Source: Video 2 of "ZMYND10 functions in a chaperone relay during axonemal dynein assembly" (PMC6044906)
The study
The authors use CRISPR to make mice mutant for Zmynd10, a gene linked to the human motile cilia disease primary ciliary dyskinesia, and examine tissues that carry motile cilia (brain ventricles, airway, oviduct, testis) to learn what the protein does.

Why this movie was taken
It is part of the basic description of the mutant mice. It shows a live coronal vibratome slice (400 µm thick) of brain from a Zmynd10 mutant at postnatal day 11, kept in culture medium (DMEM) at 37°C and 5% CO2. The view is of ependymal cilia lining a lateral ventricle, taken by high-speed video microscopy. A matching movie (Video 1) shows a wild type littermate. The picture is a single greyscale transmitted-light panel with no fluorescent marker described. The exact mutant allele for this movie, the frame rate and the playback speed are not stated, and no clock is printed. The file has 393 frames. Scale bar 20 µm.

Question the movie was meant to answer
What, if any, movement do the cilia along the ventricle surface show in this mutant?

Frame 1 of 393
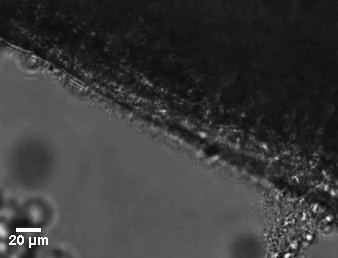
The ventricle wall of this mutant still carries a ciliated ependyma: a fringe of fine, hair-like projections, roughly 5–10 µm long, stands along much of the boundary between the dense brain tissue and the fluid-filled lumen. That length fits motile ependymal cilia, so ciliogenesis has at least partly succeeded by P11, an age when ependymal cells are normally still completing multiciliation. Each mature cell normally bears a tuft of 9+2 cilia, in which outer and inner dynein arms slide neighbouring microtubule doublets to bend the axoneme. Coordinated beating drives cerebrospinal fluid along the wall.

From other work, ZMYND10 is a cytoplasmic factor needed to assemble those dynein arms before they enter the cilium. Its loss would therefore be expected to leave cilia present but without adequate motors. The movie tests this by asking whether the cilia beat, twitch or stay still, and the rounded bodies in the lumen, probably loose cells, may serve as incidental flow tracers. The granular mass against the wall could be choroid plexus or shed tissue.

One frame cannot reveal motility. Individual cilia are distinguishable in places, but a short exposure could also freeze a beating cilium, and transmitted light says nothing about dynein content.

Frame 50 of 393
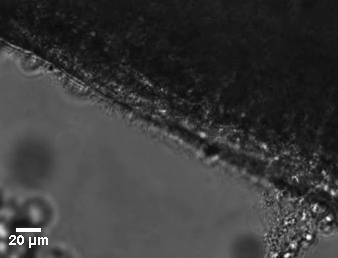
The mutant's ependymal cilia are not beating in any way I can detect: the same hair-like shafts keep their position and tilt along the wall at each moment checked across these 49 frames, with no bent power-stroke shape and no sweeping tips. Asynchronous beating tufts should be caught in different postures, so a fringe that looks the same each time points to static axonemes, though a very small twitch or a beat between the compared moments could be missed. The blurred bodies and cell cluster in the lumen also stay put, consistent with no strong cilia-driven flow, though they may simply be settled or attached. The slightly sharper outlines of the rounded bodies on the wall fit a small focus drift.

Stillness with the cilia present is what failed dynein arm assembly would predict: the doublets are probably there but lack motors to slide them. The images cannot show this directly, and poor slice health remains an alternative that the wild type movie helps address.

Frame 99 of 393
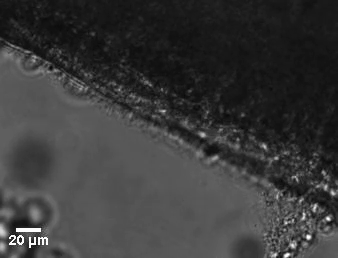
The mutant ependyma remains immotile over this second interval. Along the stretch of wall where single shafts can be resolved, the cilia hold the same spacing and lean throughout, and none is caught bent or swept over. With two successive intervals alike, a regular beat that happened to be sampled at one phase is no longer a likely explanation.

The lumen is less clear. The large blurred bodies and the cell cluster keep their places, but they may be resting on or stuck to something. A tiny speck that comes into view beside the granular mass moves only about 3 µm. A very faint, far-out-of-focus shadow seems to slide along the wall away from the mass, near the limit of what can be seen. The still bodies therefore do not show that the fluid is stagnant.

The persistent upright posture would suit shafts that are present but unpowered, as expected if ZMYND10 loss leaves axonemes short of dynein arms. The movie shows only the lack of movement, not the missing motors.

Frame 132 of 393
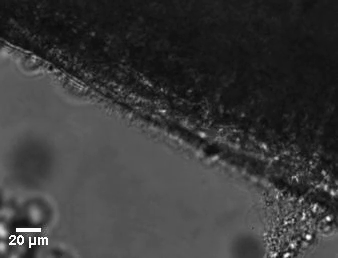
The mutant ependymal cilia stay immotile through this third interval, but something in the lumen is moving. Along the wall where single shafts resolve, the fringe keeps the same lean and spacing, while a large, strongly out-of-focus body slides some 15–20 µm across the granular mass toward open fluid. It crosses the mass without disturbing it, so it probably lies at another depth. The other blurred bodies do not follow, so they are probably settled.

The stillness of the cilia is informative. Mouse cilia without ZMYND10 lack both outer and inner dynein arms, and ependymal beating is lost (PMC5895051), which would leave nothing to slide the doublets. Stillness alone does not prove a combined loss, however: a human DNAH5 defect lacking mainly the outer arms has also been reported with total airway ciliary immotility (PMC13256310). These images cannot separate missing motors from inactive ones.

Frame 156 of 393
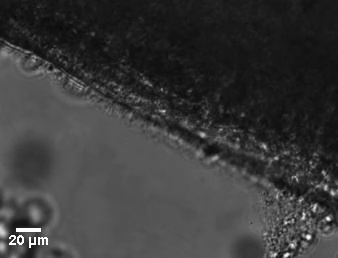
The mutant ependymal cilia still show no stroke, yet the fluid beside them is not stagnant. The large out-of-focus body leaves the granular mass and glides about 14 µm through the lumen, parallel to the wall and roughly 30 µm from it in projection. Its smooth, one-way path looks like transport by a current, not thermal wandering.

The tiny speck beside the mass, also roughly 30 µm from the wall, behaves differently. It shifts only about 4 µm, ending closer to the wall and farther from the mass, in small uneven steps with some reversals. The fluid may move faster at the depth of the blurred body, or the speck may be slowed by a nearby surface or a loose tether.

No cilium in the resolved fringe moves to drive this current. Convection in the warmed bath, settling of the medium or pumping elsewhere are possible sources, so a passing particle cannot be taken as evidence of ciliary pumping here. The frame rate is unknown, so speeds cannot be given.

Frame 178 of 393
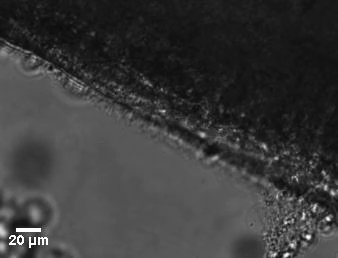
The mutant ependymal cilia remain still while a directed drift continues beside them. The fringe keeps the same lean and spacing wherever shafts resolve, with no bent or swept-over cilium. The large out-of-focus body travels about another 14 µm along the wall, away from the granular mass, at a nearly unchanged pace.

The suspended speck does not go with it, even though the blurred body passes close to it in projection. It wanders sideways by a micrometre or two and back, and ends about 1 µm farther from the ependymal wall. Two particles so close in the picture but moving so differently are probably at different depths, or the speck is loosely held by the granular mass. The speck is therefore a poor guide to flow in the lumen as a whole.

The contrast between a moving particle and a still fringe argues that the drift is not powered by these cilia. It also shows that the stillness is not a repeated or frozen image.

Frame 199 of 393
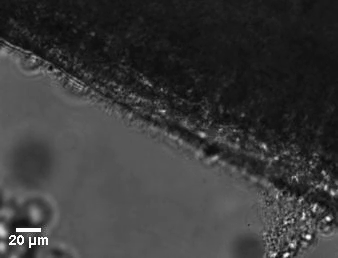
The mutant ependyma is still not beating: where single shafts resolve, the cilia keep their lean and spacing, and none is caught in a stroke. The large out-of-focus body continues its steady glide along the wall, covering about 12 µm.

The suspended speck drifts about 2.5 µm away from the granular mass, also ending slightly farther from the ependymal wall. It moves in small steps, with one brief reversal, and looks sharper by the end, so it has probably also shifted in depth. This widening gap makes a short tether to the mass less likely, though a slack one remains possible. Its net direction is partly that of the blurred body, so it may feel a weaker part of the same drift as well as thermal jostling.

Neither movement requires pumping by the cilia in view, because they show no stroke. That still fits axonemes lacking working dynein arms, without showing those arms directly.

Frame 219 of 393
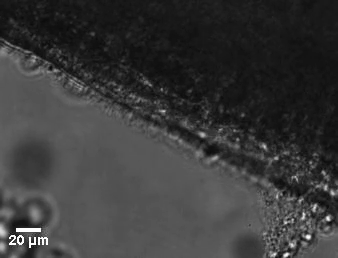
The mutant ependymal cilia remain immotile while the drift in the lumen goes on. Where individual shafts resolve, they keep the same lean and spacing, with no bend or recovery posture, and the large out-of-focus body moves about another 11 µm along the wall in the same direction.

The suspended speck now departs from that direction. It jitters almost in place, then ends about 1 µm back toward the granular mass, so the current carrying the blurred body does not carry the speck. This fits flow that differs with depth, or a slack tether that holds the speck locally.

The steadiness of the drift says something about its source. Separate patches of beating cilia often make uneven, locally changing currents, whereas this body moves smoothly past a long stretch of motionless fringe. A bath-scale current, such as thermal convection, is probably the simpler source, but pumping outside the field cannot be excluded.

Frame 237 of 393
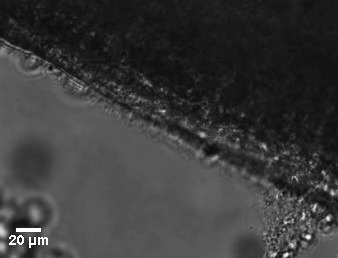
The mutant ependymal cilia remain motionless through this interval. Where individual shafts resolve, the fringe keeps the same spacing and lean, so there is still no sign of dynein-driven bending. Farther out, the large out-of-focus body glides on by about 12 µm, parallel to the wall.

The suspended speck creeps about 2.5 µm, away from the ependymal wall and closer to the granular mass, in small uneven steps. It also looks less distinct by the end, so it has probably moved in depth as well. Its creep now runs broadly opposite to the blurred body's path, so the two cannot simply be riding one uniform current. Local recirculation next to the mass, settling, a slack tether or thermal motion could each explain the speck.

Whatever moves the fluid, the still cilia beside it offer no visible stroke to drive it. The observations remain compatible with failed dynein-arm assembly, without testing that mechanism directly.

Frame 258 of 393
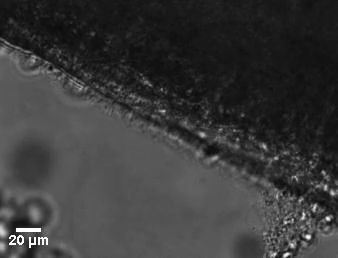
The mutant ependymal cilia stay immotile. Where single shafts resolve along the wall, they keep the same lean and spacing, and none is caught in a bent or swept-over posture. The large out-of-focus body keeps to its straight course and advances about 13 µm along the wall.

The suspended speck carries on toward the granular mass, moving about 2 µm and becoming fainter, probably because it has shifted slightly in depth. Its return over this and the two preceding intervals has undone much of its earlier drift away from the mass. Such slow excursions could be thermal wandering or a weak eddy beside the mass, and a slack attachment would also keep it local.

The tissue thus lacks the stroke expected of working ependymal cilia, while the fluid some tens of micrometres away still moves. Axonemes without functional dynein arms would behave this way in an outside current, but the stillness alone cannot distinguish missing motors from inactive ones.

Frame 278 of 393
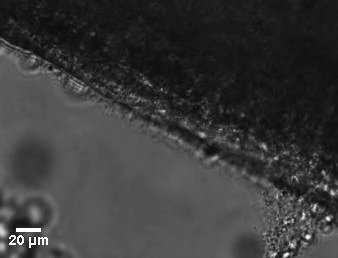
The mutant ependymal cilia stay immotile through this interval: where single shafts resolve along the wall, their lean and spacing are unchanged and no bent or swept-over cilium appears. The large out-of-focus body passes along the wall by about another 13 µm, and the cilia nearest its path do not lean or sway as it goes by.

The suspended speck shifts about 1.5 µm toward the granular mass. By the end it is hard to make out, probably because it has moved out of the focal plane. It has never joined the drift of the blurred body, so it reports only local conditions beside the mass.

The main evidence remains the cilia themselves, which are present but show no stroke, as expected if their axonemes lack working dynein arms. The moving body shows that a lack of stroke here does not mean that all the fluid is still.

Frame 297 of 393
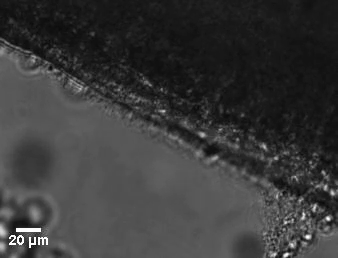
The mutant ependymal cilia remain immotile. Along the best-resolved stretch of wall, the same short shafts and gaps persist, with no bend, sweep or twitch larger than image flicker.

This stretch is several tens of micrometres long, so it probably spans several ependymal cells, and the stillness is shared between neighbours. If some of these cells had working cilia, their strokes should also rock the passive shafts beside them, yet none sways. That fits a defect common to all the cells, as a germline loss of ZMYND10 would cause, better than a few immature or damaged cells scattered among beating ones. A slice-wide loss of health or ATP could also silence every cell, and this movie alone cannot exclude that.

The suspended speck is lost during this interval, but the large out-of-focus body still advances about 12 µm along the wall. One rounded body on the wall brightens inside while its bright rim fades. The shafts beside it stay equally sharp, so that body may be shifting in depth or swelling.

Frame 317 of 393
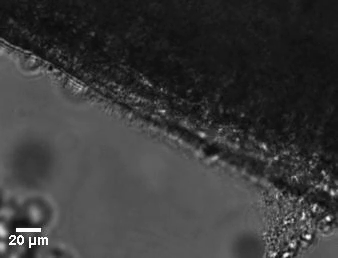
The mutant ependymal cilia did not visibly change: the same shafts and gaps recur along the best-resolved wall, with no stroke or twitch above flicker. The fluid is still moving, because the large out-of-focus body slides about another 12 µm along the wall, while the settled bodies hold their places.

The unbroken posture beside a drifting particle says something about the resting cilium. A cilium is anchored by its basal body and stiffened by its microtubule doublets, so thermal jostling or a slow outside current should bend it little. Fluid also slows close to a surface, so cilia a few micrometres long would feel less of a current than a particle some 30 µm away. Visible bending would need motor-driven sliding or a much stronger flow. Intermittent beating with long pauses is becoming less likely, though with an unstated frame rate the real observation time could be short. Missing dynein arms remain an inference.

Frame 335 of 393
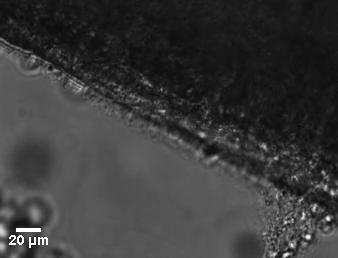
The mutant ependymal cilia did not visibly change: the same shafts and gaps persist along the best-resolved wall, and none bends or sweeps, while the large out-of-focus body drifts on by about 10 µm.

This lasting stillness along a wall that keeps its ciliary fringe separates two steps of ependymal maturation, building cilia and powering them, and places the visible failure at the second. For the animal, the likely cost is poor local movement of cerebrospinal fluid. The drift here does not contradict that, because a current in an open slice bath need not exist in the closed ventricle. Other Zmynd10-null mice develop severe hydrocephalus (PMC5895051). How lost motility leads there is not settled: obstruction of the aqueduct is one route, but in Rsph9 mutants, whose ependymal cilia beat abnormally, hydrocephalus develops with the aqueduct open (PMC7382491). This single stretch of wall cannot show ventricle size or whole-brain flow, so that consequence remains an inference.

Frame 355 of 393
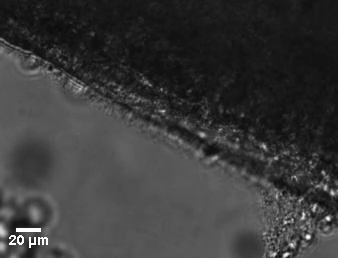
The mutant ependymal cilia did not visibly change. Along the best-resolved wall, the same shafts keep their lean and spacing. The large out-of-focus body continues along the wall by about 13 µm, still without any ciliary stroke beneath it.

The shape of the resting shafts bears weakly on the cause. In other cilia, sudden ATP loss can lock attached dyneins in rigor and freeze axonemes in bent, wave-like postures. Here the shafts that can be resolved look fairly straight, which fits doublets with few or no dynein arms linking them somewhat better than motors stalled mid-stroke. Many cilia are too blurred to judge, and healthy arms that are merely inactive could also leave straight shafts, so poor slice health is not excluded and the wild type slice remains the key control.

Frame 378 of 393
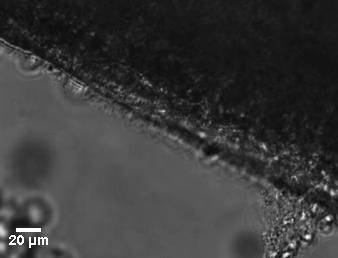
The mutant ependymal cilia did not visibly change. The resolved shafts beside the rounded body on the wall keep the same spacing and lean, so there is still no visible stroke, while the large out-of-focus body drifts about 13 µm farther along the wall.

Lost motility may also affect how the tissue matures. In culture, ependymal cells align their ciliary beating with an applied fluid flow, most readily during maturation, and cilia-driven flow is thought to help set this direction in the brain (PMC7790191). A wall that never beats would lack its own contribution to that cue, so its cilia could remain poorly aligned even where they are built. The drift seen here cannot stand in for that cue, since its origin is unknown and it may exist only in the slice bath. This is a prediction: the side view shows shafts standing off the wall but not basal-body orientation, and the movie cannot show whether these cilia ever beat earlier.

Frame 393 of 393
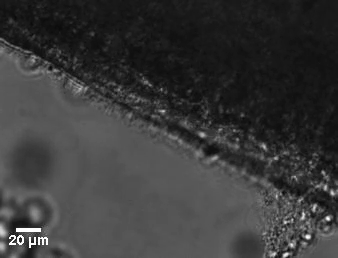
The mutant ependymal cilia stayed immotile to the end of the movie: beside the rounded body on the wall, the same shafts keep their lean and spacing through this last interval. The large out-of-focus body still moves, by about 8 µm, and has now travelled roughly 160 µm along the wall since it left the granular mass. For this stretch of ventricle, the answer is therefore cilia that are present but show no detectable beat, beside fluid that drifts steadily for some other reason.

The simplest explanation for the still cilia, given what is known of ZMYND10 elsewhere, is that the cells extend axonemes without supplying enough assembled dynein arms to slide the doublets. Transmitted light shows that the shafts stand but not whether their internal structure is normal. Electron microscopy or dynein staining would test for the arms. Adding ATP to permeabilised cilia could help separate lost motor function from energy failure, and the wild type slice controls for the preparation.

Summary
Ependymal cells normally move cerebrospinal fluid along the ventricle wall by beating tufts of cilia, whose dynein arms slide microtubule doublets to bend each axoneme. In this Zmynd10 mutant slice, the cells carry a ciliary fringe from frame 1, but the resolvable shafts keep the same spacing and lean through frame 393, with no detectable stroke or twitch. Neighbouring cells probably share this stillness, since it spans several tens of micrometres of wall. The same measurement picks up clear, fast movement at the wall of the wild type slice.

The fluid is not stagnant, however. A large out-of-focus body comes off the granular mass by about frame 132 and glides roughly 160 µm along the wall by frame 393, at a nearly constant 0.6 µm per frame. A much fainter shadow probably drifts the same way earlier. A small speck beside the mass (about frames 60–285) wanders by micrometres and does not follow, so it is probably at another depth or loosely held. The still cilia in view do not drive this current, and its source is unknown. From other work, Zmynd10-null mouse cilia are built normally but lack dynein arms (PMC5895051), so these cells have probably built cilia without enough working motors. The movie does not show those motors. No frame rate is given, so real speeds are unknown.

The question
The cilia show no detectable movement: they are present but immotile along this stretch of wall. The movie answers the question clearly for the resolvable cilia, and partly for the ventricle as a whole. Regular sideways movement of the in-focus shafts by even a few tenths of a micrometre should have been detectable. Blurred cilia and other regions remain untested. The movie does not show absent flow, because a particle is carried steadily past the motionless fringe (frames 132–393). Nor can it establish the cause; the beating wild type slice argues against a general preparation effect but cannot vouch for the health of this slice.

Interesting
1. An out-of-focus body travels steadily along the wall beside still cilia (about frames 99–393). This could be convection in the warmed bath, settling medium, or pumping outside the field. Confidence that it moves is high; confidence in any source is low. Tracking beads at several depths and a known frame rate, before and after stopping all cilia, in mutant and wild type slices, would test it.

2. The resolved shafts look fairly straight and stay upright (frames 1–393). This could reflect doublets lacking dynein links rather than motors locked in rigor. Confidence is low, since inactive arms could look alike. Electron microscopy, dynein staining and ATP added to permeabilised cilia would help.

3. Rounded bodies rest on the wall and a granular mass abuts it throughout, and one rounded body brightens inside as its rim darkens (mostly about frames 240–325). Without ciliary clearance, cells or debris may be retained, but the mass could be choroid plexus and the bodies slicing debris or swelling cells. Confidence is low. Cell-type staining, and counts of wall-attached bodies in intact mutant and wild type ventricles, would distinguish these.

